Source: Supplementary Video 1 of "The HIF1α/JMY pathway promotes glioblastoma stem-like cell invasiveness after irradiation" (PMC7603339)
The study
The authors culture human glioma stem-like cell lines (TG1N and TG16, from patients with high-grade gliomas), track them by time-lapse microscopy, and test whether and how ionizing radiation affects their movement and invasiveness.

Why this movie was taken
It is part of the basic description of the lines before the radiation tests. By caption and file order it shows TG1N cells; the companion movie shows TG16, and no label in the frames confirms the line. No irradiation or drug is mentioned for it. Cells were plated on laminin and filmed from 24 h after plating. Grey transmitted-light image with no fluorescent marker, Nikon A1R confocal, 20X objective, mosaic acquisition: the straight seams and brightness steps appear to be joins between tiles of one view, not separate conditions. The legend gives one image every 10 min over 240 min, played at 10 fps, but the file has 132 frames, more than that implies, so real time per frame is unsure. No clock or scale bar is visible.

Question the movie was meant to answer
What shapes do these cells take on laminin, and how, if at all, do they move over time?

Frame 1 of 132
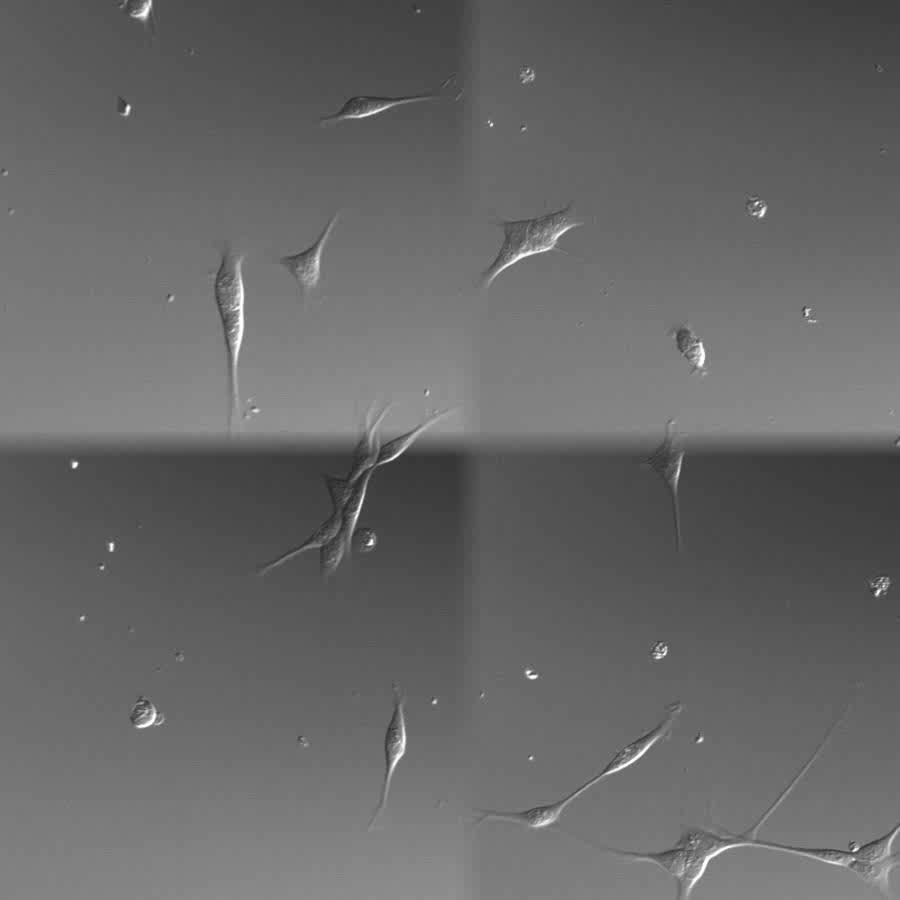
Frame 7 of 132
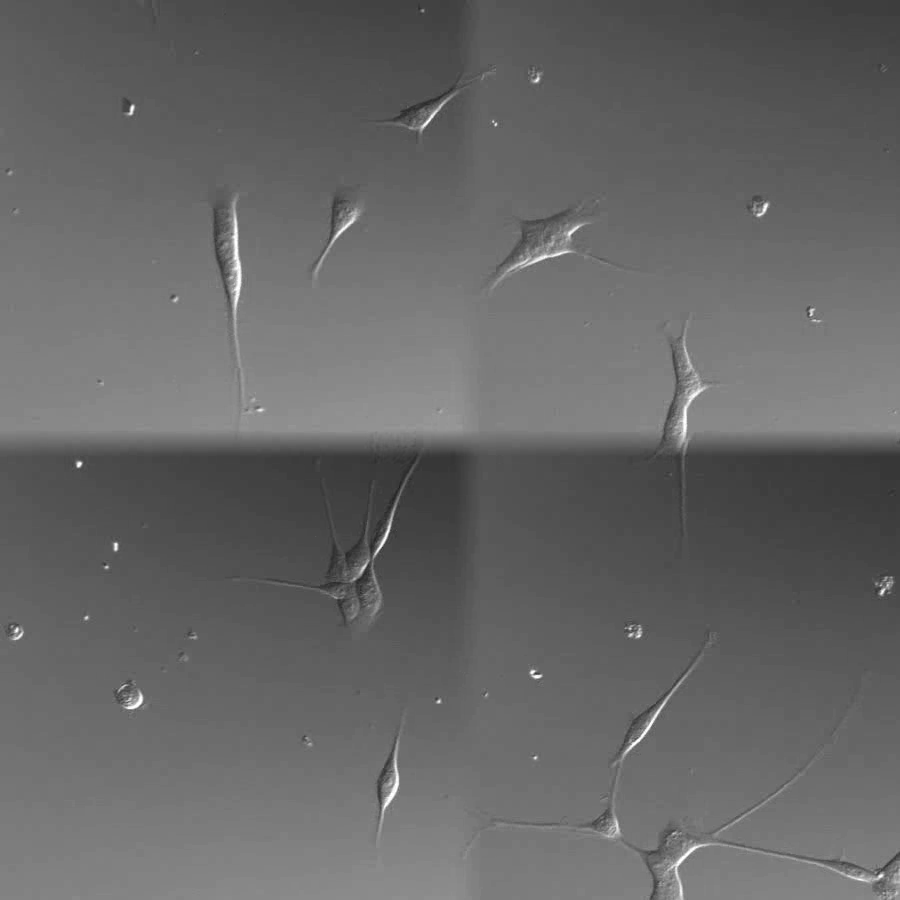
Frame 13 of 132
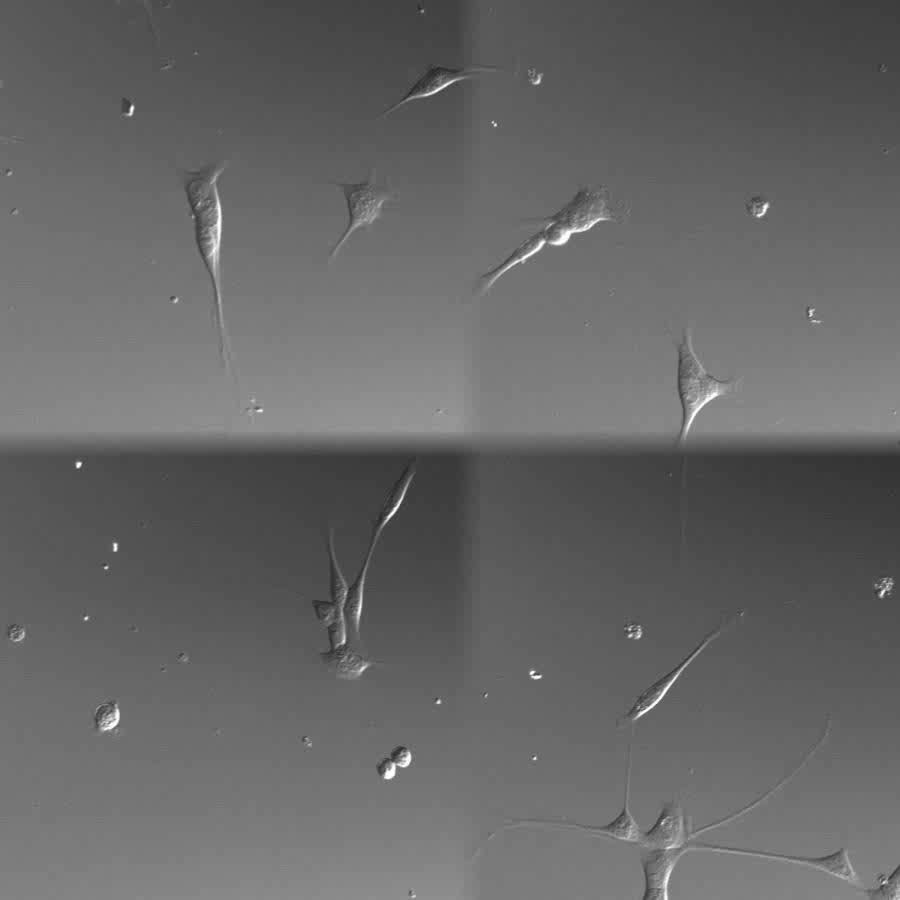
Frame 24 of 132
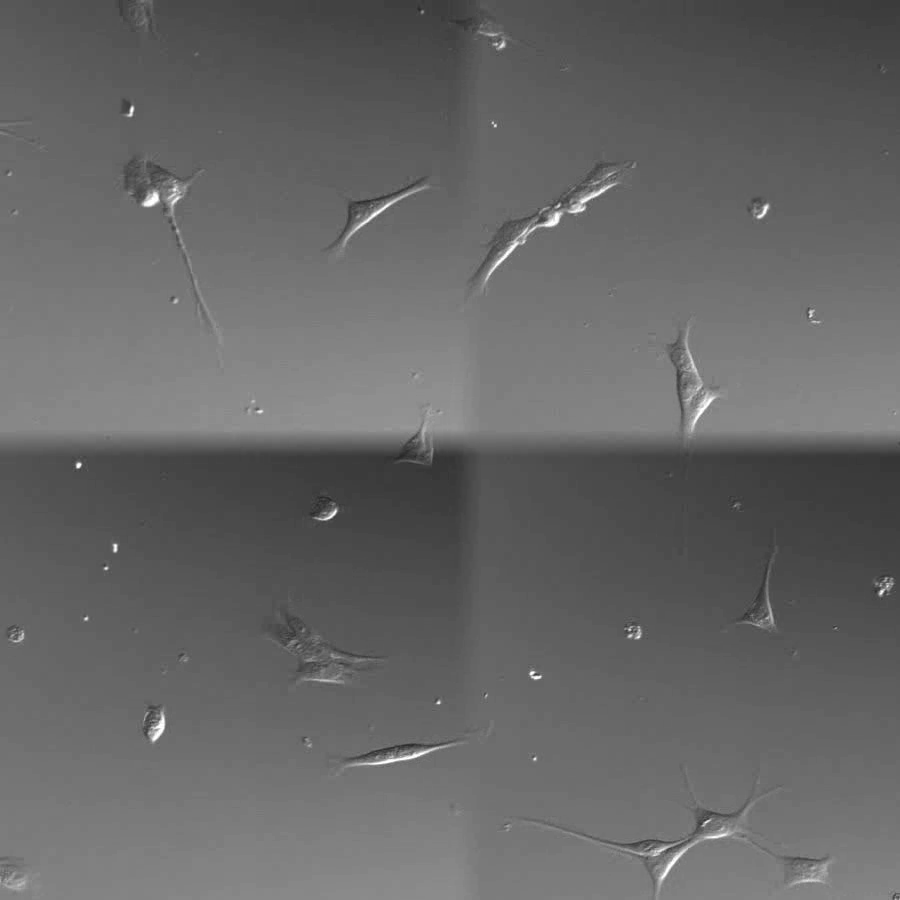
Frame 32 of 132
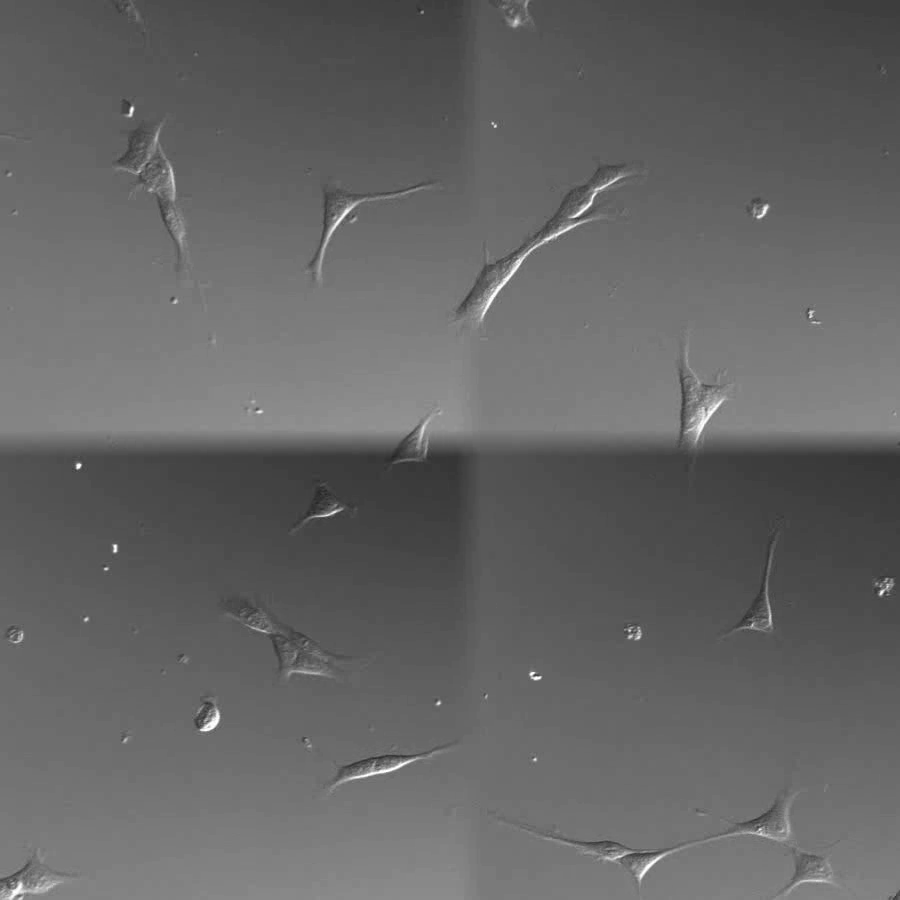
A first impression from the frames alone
The 'unattached' round body may be a living, wandering amoeboid cell that stops moving when it turns grainy. Seen: from frame 1 to about frame 94 this body changes outline (round, elongated at 15, pear-shaped at 24 and 34, oval at 60) and wanders back and forth within a small territory, while small debris particles elsewhere stay fixed. After it blebs and turns grainy (95-98) it keeps almost the same place through about frame 120. Inference: if flow had moved it, there is no obvious reason for it to stop at apparent death. This weakens the notes' reading of passive drift and suggests a weakly adherent, rounded motility mode beside the spindle mode. Established: some tumour cells, glioma included, can use rounded, bleb-driven movement. Alternative: a floating cell that stuck to laminin as it died.

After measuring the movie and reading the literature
A round tumour cell roamed until it died
In one movie, a single rounded brain-tumour stem-like cell that never spread on the dish kept changing shape and wandering for 94 frames, then blebbed, turned grainy and lay still for about 25 frames before its remains shifted to a neighbouring cell.

This rests on one cell in one movie, with no viability dye, adhesion readout or inhibitor. Within that limit, the first reader's observation is confirmed and the interpretation is partly supported.

For frames 1-94 the round body roams an area of 112 x 87 pixels, averaging 7.9 pixels per frame, with short directional memory, while fixed particles move a fraction of a pixel. It repeatedly lengthens into lemon and pear shapes with tails and spikes. When it lengthens it also narrows, from about 33 to 29 pixels, which a simple spheroid tumbling in the medium would not do; the corpse does not show this relation. All 8 other compact bodies tracked for at least 30 frames stay nearly still while free, but they are smaller and may be stuck debris. A living, actively deforming cell is therefore the best reading.

It slowly shrinks, rounds and slows, blebs at frames 95-96, becomes grainy by about 104-106, and then holds its place. The sequence looks like apoptosis with later swelling; that is inference.

Several results cut against a stronger claim. The body's stillness after death does not prove its earlier movement was its own, because it may have become glued down: on leaving after frame 120 it left a faint mark. It then moved about 90 pixels to a neighbouring cell, with one step larger than any in life. Whether the neighbour pulled it is unresolved, although elsewhere in the movie a cell process visibly drags a grainy body (1 event). Protrusions align with the step just taken, but predict the next step only weakly in one analysis and not in another. Crawling, as opposed to swinging on unseen tethers, is thus not demonstrated. Clear blebs appear only at death, so bleb-driven amoeboid movement is not supported. Its mean step exceeded that of 17 of 18 other cell tracks, but that tracking is biased toward slow cells.

In the companion TG16 movie round live cells also deform, move and respread, but the full wandering-to-death sequence was found in 0 of 1 other movies.

The authors already report a spherical, blebbing, slower-moving form for TG16 that alternates with the elongated form, and call TG1N mainly bipolar. No viewed figure shows a round TG1N cell. Rounded glioma motility is known after SOX2 knockdown, and death of unattached stem cells is known. What remains new is one such cell in TG1N, followed to its death. Tracking many round TG1N cells with a viability dye, z-stacks and ROCK inhibition would settle whether this is a regular state.

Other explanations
(a) Passive drift or rocking as main source of displacement: about 20%. For: bounded territory, corpse moves later, corpse may have been glued down at death (faint mark left behind). Against: active shape change, memory, constant focus. (b) Live cell swinging on unresolved tethers: about 15%; not testable without labels. (c) Prolonged mitotic arrest then death: under 5%; repeated elongation argues against, and another cell rounds, divides and spreads within about frames 12-19 (supplied sheet). (d) Stage movement or seam: excluded. FINAL CORPSE MOVE: capture by the neighbour about 55%, detachment and drift onto it about 45%; no link resolved. For capture: elsewhere in this movie a grainy body rocks in place and is then reached by a cell process and pulled back with it at frames 14-16 (1 event).

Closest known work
Nearest: the source paper PMC7603339 (opened): a motile spherical, blebbing form in TG16. Left as new: one round, not overtly blebbing cell in TG1N followed to death. PMC3228695 (opened in passages): SOX2-knockdown U343 glioma cells bleb, round up, make worm-like movements; ROCK inhibitor blocks blebbing; induced, not spontaneous. PMC8773151 (opened): drug-induced mesenchymal-amoeboid switch in glioma lines; induced. PMC6414319 (opened): embryonic stem cells that fail to attach eventually die; other cell type. PMC3312890 (opened): astrocytes collect and engulf corpses; engulfment not seen here. PMC6695441 (abstract only): non-professional phagocytosis is general, cancer cells included.

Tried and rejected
Stage drift and seam. Simple rigid tumbling. Protrusion-led steering: two versions disagree, not claimed. Speed at or above spread cells: biased comparison, not claimed. Permanent arrest at death. Engulfment: contact only. A small moving body as evidence of drift (5.1 px/frame, frames 1-16): on inspection it mainly rocks in place and is then dragged by a cell process. Absolute speed: no scale bar is visible, and 240 min at 10 min does not fit 132 frames.

